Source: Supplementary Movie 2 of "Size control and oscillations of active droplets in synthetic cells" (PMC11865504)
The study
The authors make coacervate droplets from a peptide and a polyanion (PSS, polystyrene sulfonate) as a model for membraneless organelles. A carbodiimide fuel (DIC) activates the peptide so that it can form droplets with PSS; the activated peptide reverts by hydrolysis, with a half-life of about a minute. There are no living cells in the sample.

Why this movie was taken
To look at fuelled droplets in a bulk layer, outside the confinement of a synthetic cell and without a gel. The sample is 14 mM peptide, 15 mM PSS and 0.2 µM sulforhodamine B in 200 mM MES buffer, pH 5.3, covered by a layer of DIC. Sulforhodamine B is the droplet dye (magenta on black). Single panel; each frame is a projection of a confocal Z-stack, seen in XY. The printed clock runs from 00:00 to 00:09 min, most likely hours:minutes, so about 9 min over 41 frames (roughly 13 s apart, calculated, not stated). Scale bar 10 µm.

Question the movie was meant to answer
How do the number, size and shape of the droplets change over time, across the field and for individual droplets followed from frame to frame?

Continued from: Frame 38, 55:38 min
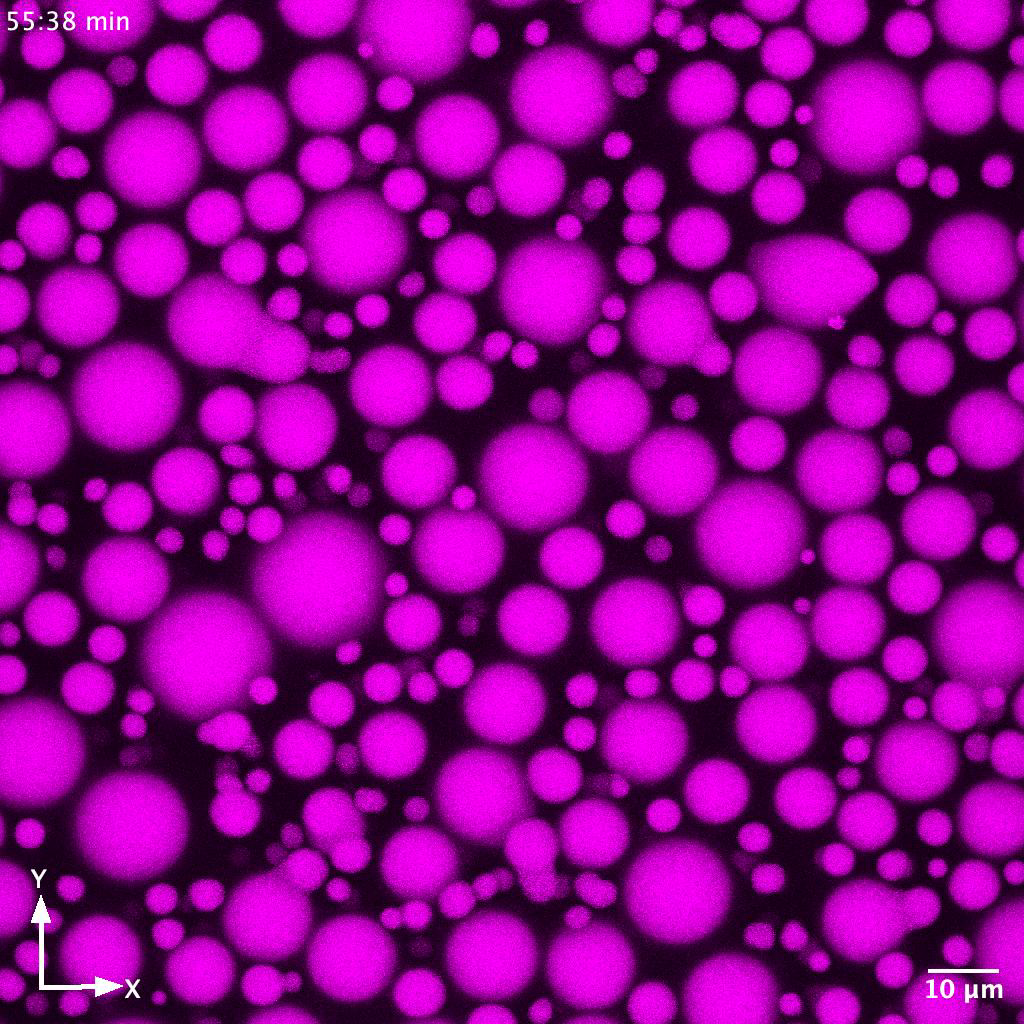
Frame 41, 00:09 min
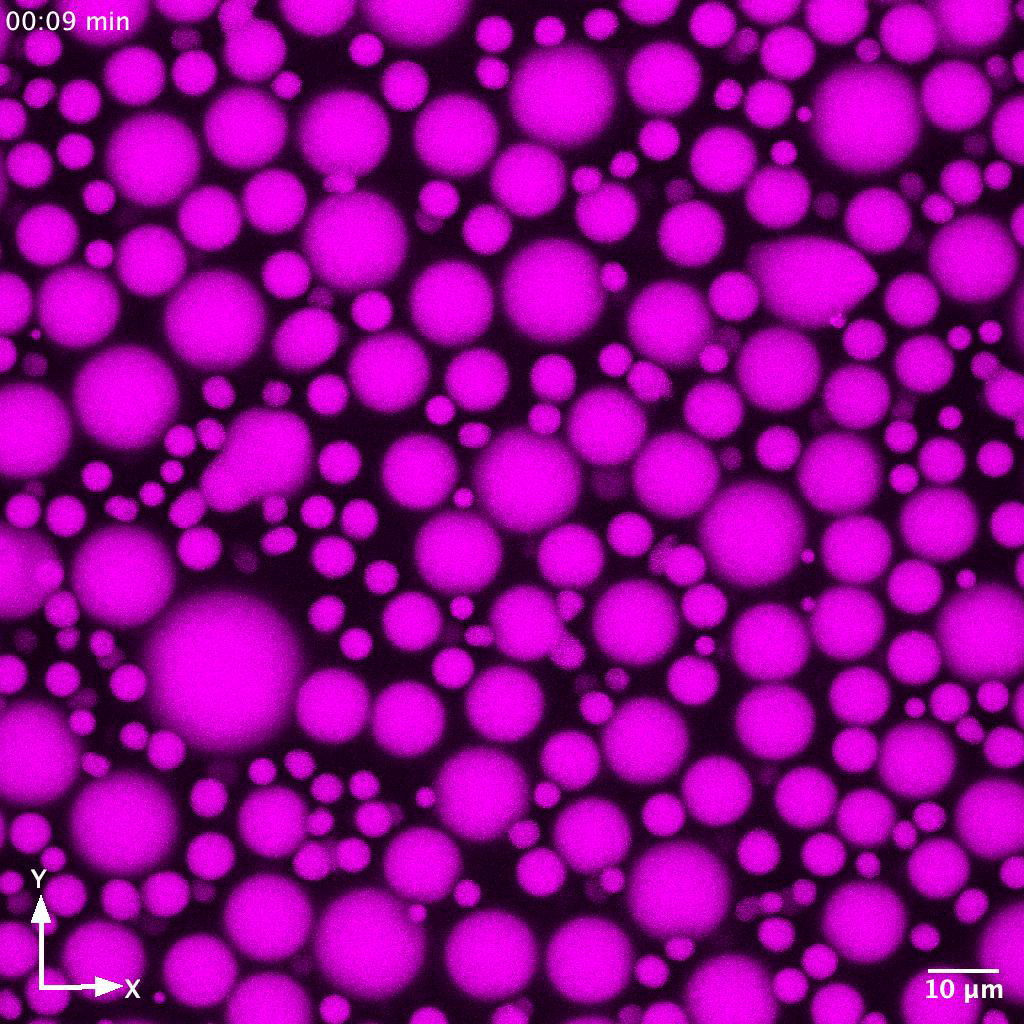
Fusion has joined the two largest droplets in the field, producing the largest droplet of the movie. The clock has rolled past the hour, so this frame is about 60:09, and frames are 90 s apart. The left-hand giants, about 17.5 and 16.5 µm wide, had stood side by side since about 51 min with their blurred rims meeting but their bodies still 1–2 µm apart. By 58:38 one round droplet about 21 µm wide had replaced them. If spherical, their volumes roughly match, so even giants fuse and relax within 90 s. What brought them together is not visible; a small droplet bridging the gap is one possibility.

Above it, 10.5 and 9.5 µm droplets gave way to an elongated body in the last 90 s, probably caught mid-fusion. Small droplets are entering the new gap, mostly at its edges.

Undisturbed droplets above 14 µm narrowed by about 0.6 µm in 4.5 min, 10–12 µm ones by about 0.2 µm, and 6–10 µm ones widened slightly, again suggesting size-dependent hydrolytic loss. The tapered body remains pinned. Over the hour, merging has built ever larger droplets, but their shrinkage and the steady return of small ones have held the population nearly constant since about 24 min.

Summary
This cell-free system balances chemical supply against loss. DIC activates peptide, which condenses with PSS, and hydrolysis returns it to solution. The clock passes the hour, so the movie covers about 60 min at 90 s intervals, not 9 min. Widths here are at half brightness; the blurred rims of giants reach about 1 µm further.

At 00:00, about 620 droplets, mostly 2–5 µm wide, cover 22% of the field. For about 20 min they grow both by gaining material and by fusion, until they cover about 57%. Coverage then stays at 54–58%, which suggests a steady state. Groups of neighbours repeatedly give way to one round droplet of roughly their summed volume, if spherical, usually within 90–180 s, so the material remains liquid. The largest droplets reach 11 µm by 12 min, 16 µm by 18 min, 18.5 µm by 31:34 and 21 µm by 58:38.

Between fusions, large droplets shrink. The central giant narrowed from 18.6 to 14 µm between 31:34 and the end without visible contact. Undisturbed 6–8 µm droplets tended to widen, and those near 9–10 µm kept their size.

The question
The movie answers this largely. Droplet number falls from about 620 to 284 by 24:03, then stays at 270–290, because small droplets replace those lost to fusion. Median width rises from 2.9 to about 5.5 µm, maximum width from about 5 to 21 µm, and the relative size spread nearly doubles. Droplets become round within minutes, and lobed or elongated mergers usually relax, except for one tapered body. Coarsening occurs across the whole field, in local bursts (12:01, 18:02, 31:34, 58:38). Individual large droplets follow a saw-tooth: a jump in width at each fusion, then slow narrowing.

Individual tracking is impossible at first and reliable only for settled droplets later. Z-projection hides vertical arrivals and overlaps, and 90 s gaps hide the moment of fusion. True volume is inferred from width, not measured.

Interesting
Fusion and chemistry pull size in opposite directions. After 24 min, undisturbed droplets above 14 µm narrow by about 1.3 µm or more per 10 min, 11–12 µm ones by 0.8 µm, 9–10 µm ones not at all, while 6–7 µm ones widen by about 0.6 µm. Activation outside and hydrolysis inside, as in closely related droplets (PMC10582082), would explain a preferred size near 9–10 µm. Droplet brightness and edge sharpness held steady, which argues against bleaching or blur. Confidence is high for the trend and moderate for the cause; small unseen fusions may add to the widening. The companion gel movies, where fusion is blocked, show mixed sizes converging to about 2 µm, which supports size control. Test: repeat with an unfuelled, permanently droplet-forming peptide.

Small droplets persist beside giants, refilling gaps within minutes. They may sink from nearer the DIC layer, or condense locally from peptide the giants release. Confidence in either is low. Test: record XZ stacks from floor to DIC interface.

One body resisted rounding: a ragged mass merged with its neighbour near 16:32, and the result kept a tip at one site. It looked round for a few minutes after absorbing neighbours, then the tip reappeared as it shrank, and later it lost width but not length. Surface pinning is likely, with moderate to high confidence; related droplets also wet the floor (PMC10582082). Test: compare passivated glass and measure fluorescence recovery at the tip.

